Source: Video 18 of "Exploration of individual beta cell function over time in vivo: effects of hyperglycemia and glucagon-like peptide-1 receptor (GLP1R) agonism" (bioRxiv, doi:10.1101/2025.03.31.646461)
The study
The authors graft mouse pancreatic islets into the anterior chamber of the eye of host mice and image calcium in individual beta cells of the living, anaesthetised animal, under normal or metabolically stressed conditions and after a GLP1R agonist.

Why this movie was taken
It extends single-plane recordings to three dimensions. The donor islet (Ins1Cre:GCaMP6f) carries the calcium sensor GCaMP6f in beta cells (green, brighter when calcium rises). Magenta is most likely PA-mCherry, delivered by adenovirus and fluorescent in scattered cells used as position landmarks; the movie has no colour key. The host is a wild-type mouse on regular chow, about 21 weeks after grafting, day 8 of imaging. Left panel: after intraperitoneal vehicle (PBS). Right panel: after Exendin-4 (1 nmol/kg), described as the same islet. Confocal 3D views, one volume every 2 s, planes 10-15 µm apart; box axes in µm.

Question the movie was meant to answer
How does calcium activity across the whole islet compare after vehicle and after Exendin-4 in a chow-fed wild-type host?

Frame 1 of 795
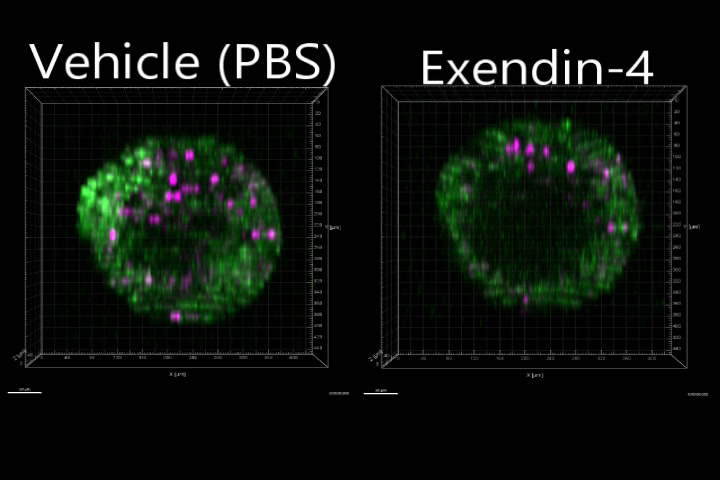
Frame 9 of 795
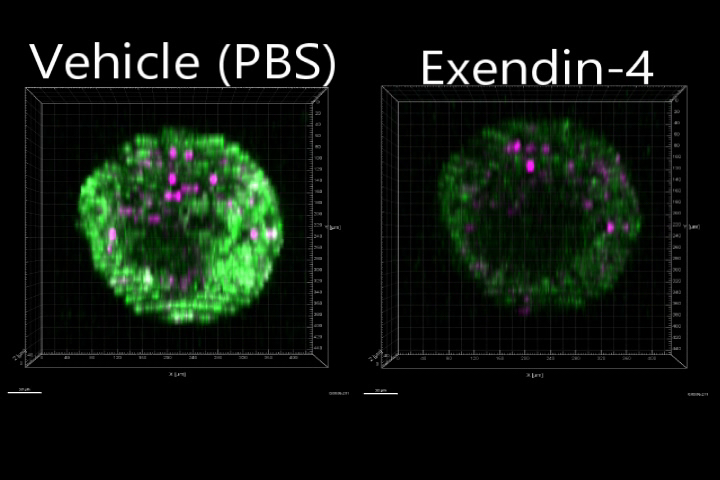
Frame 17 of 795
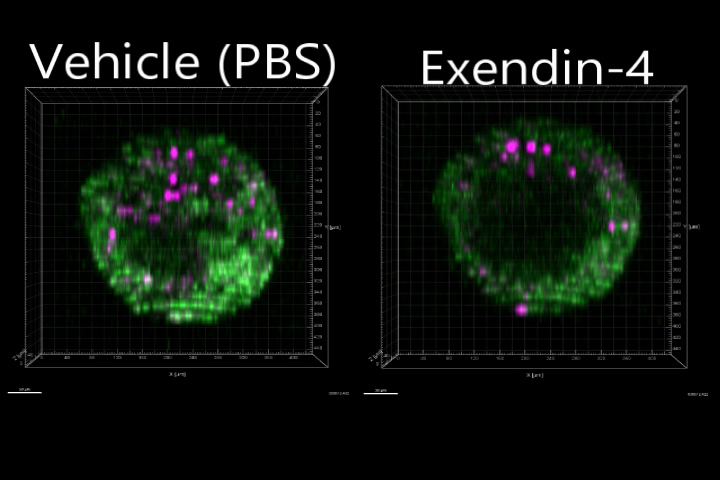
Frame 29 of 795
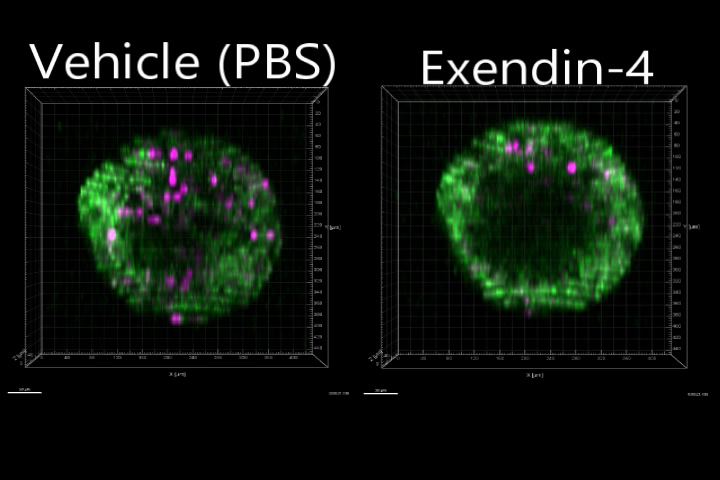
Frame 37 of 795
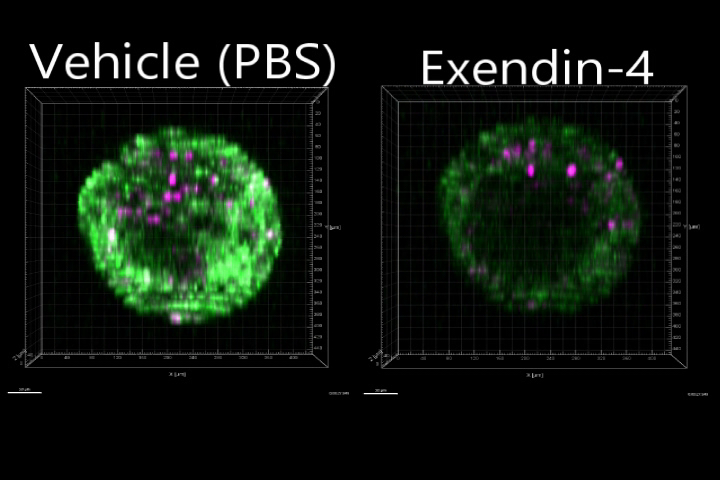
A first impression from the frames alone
The favoured wave origin coincides with an anatomical lobe bounded by a notch. Seen: the leading flank is a bulge set off from the upper pole by a lasting indentation in the vehicle outline. When it is active early (frames 1, 29, 204, 702), the tissue across the notch is much dimmer, so the functional edge lies near the anatomical one. Known: a small group with fewer coupled neighbours loses less current to them and can reach threshold more easily; septa and vessel entry points can also divide islets. Inference: the early-firing region may be set by lobular architecture, local gap junction load or perfusion, instead of rare intrinsically special cells. The notes describe the origin but not this structural match.

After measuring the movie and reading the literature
Waves often start beside one islet's notch
In one grafted islet about half of the calcium waves (12 of 23) begin in a bulging flank beside a surface notch and reach the far side late, but the delay is less distinct after Exendin-4 and another islet with a side lobe does not start its waves there more than elsewhere along the same edge, so anatomy is not shown to be the cause.

No vessel, matrix or gap-junction label exists for this graft, so the proposed cause cannot be tested here; the one indirect test, repetition in another lobed islet, came out against it.

Beta cells are electrically coupled and calcium waves usually start at one part of the islet edge. The first reader saw that here the start lies in a bulging flank beside a notch, and suggested that anatomy, not special leader cells, sets it.

The match is seen. A notch is found at about the same angle in both recordings, though its visibility varies with focus. After vehicle, 12 of 23 waves start in the 50-degree sector beside it; after Exendin-4, 8 of 18. The flank leads the upper pole in 17 of 23 and 12 of 18. It is a preference: 5 of 23 and 7 of 18 waves start well away from that side, and the bias weakens during the vehicle recording. Part of the dimness across the notch is static.

The reader asked for extra delay across the notch against equal distance elsewhere. In vehicle this is partly met: median 1.28 s over all waves, larger than all three control arcs in 13 of 23, and next to the notch lies the steepest zone on the rim. That zone reaches onto the pole side and is not pinned to the notch floor; a narrower arc shows no clear excess. After Exendin-4 the median is 0.63 s: slower than within the lobe (p=0.018), not slower than the southern arcs, and only 18th of 36 rim positions. A hard fixed barrier is therefore unlikely; a partial one is not excluded. Volumes come every 2 s, planes are scanned in turn, and Exendin-4 images are dimmer.

In video 4 an islet with a side lobe leads on average, but wave by wave the lobe is earliest in only 13 of 45, against 20 for the tissue below and 12 for the tissue above. The paper's Fig. 1 also marks leaders on both lobe and body. In video 14 a smooth edge is the usual vehicle origin (Fig. 3).

The paper reports peripheral leaders and Fig. 4G shows this flank lit first, but it never discusses lobes. Isolated-islet 3D imaging already finds peripheral origins that move between waves, and first responders are known to be excitable and weakly coupled. A regional excitability gradient is my preferred reading, by inference. What remains new is one coincidence in one graft; faster volumes and a stain in several lobed islets would decide it.

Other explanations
1. Lobe geometry or weak coupling at the notch sets the origin and its edge (first reader), about 20%. For: flank abuts notch; steep vehicle step near it; Exendin-4 step also above the within-lobe arc (p=0.018). Against: southern side open with no notch; 11/23 and 10/18 waves start outside the 130-180 deg sector; the Exendin-4 zone ranks only 18th of 36; video 4 lobe earliest in 13/45 only.
2. Perfusion or vessel entry near the notch, about 10%. For: dark gaps resembling vessels nearby. Against: nothing direct; no vessel label or flow here. Untested.
3. Sampling or display as main source of the apparent sharp step, about 15%. For: most lags are below one volume interval; planes scanned in turn; depth drift; weaker signal at pole. Against: origin changes between waves, and the lobe-pole lead exceeds 2.1 s in 3/23 vehicle waves (up to 3.1 s), which a fixed scan offset below one volume cannot give. It cannot by itself explain the recurrent early flank.

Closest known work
PMC11820133 (opened in passages), nearest: 3D light-sheet imaging of isolated islets; waves start at the periphery, the axis rotates between waves, glucokinase activation steadies it. Same: regional, peripheral, non-exclusive origin. Differs: isolated islets; no outline or lobe test in the passages read.
PMC9506623 (opened in passages): first responders have higher excitability and lower coupling; response time grows with distance from them; some islets have several response domains. Same: the low-load mechanism proposed here. Differs: first phase, single plane, cell coupling rather than lobes.
Abstract only: PMC8118513, small subpopulations do not drive islet dynamics via gap junctions; PMC8289414, altered architecture lowers synchrony in vivo; PMC1991600, model of cytoarchitecture and oscillation.
Left as new: only the coincidence of a favoured origin and a slow zone with a notch in one in vivo graft. No title or abstract in eight searches described it.

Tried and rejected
A first activation map mixed in the previous wave's fall and was replaced. My earlier statements withdrawn: that video 4 repeats the finding (wave-by-wave count says no); that after Exendin-4 the crossing is no slower than any control arc (it is slower than the within-lobe arc over all waves, p=0.018); that two waves lead by more than 3 s (only one, 3.1 s; three exceed 2.1 s). Selecting lobe-early waves could inflate steps, so all waves were also counted and every rim position compared. The steepest clockwise step falls at 110-150 deg in 10/17 vehicle and 6/10 Exendin-4 lobe-early waves: weak, since the search window favours this zone. Frozen end of the Exendin-4 panel excluded.

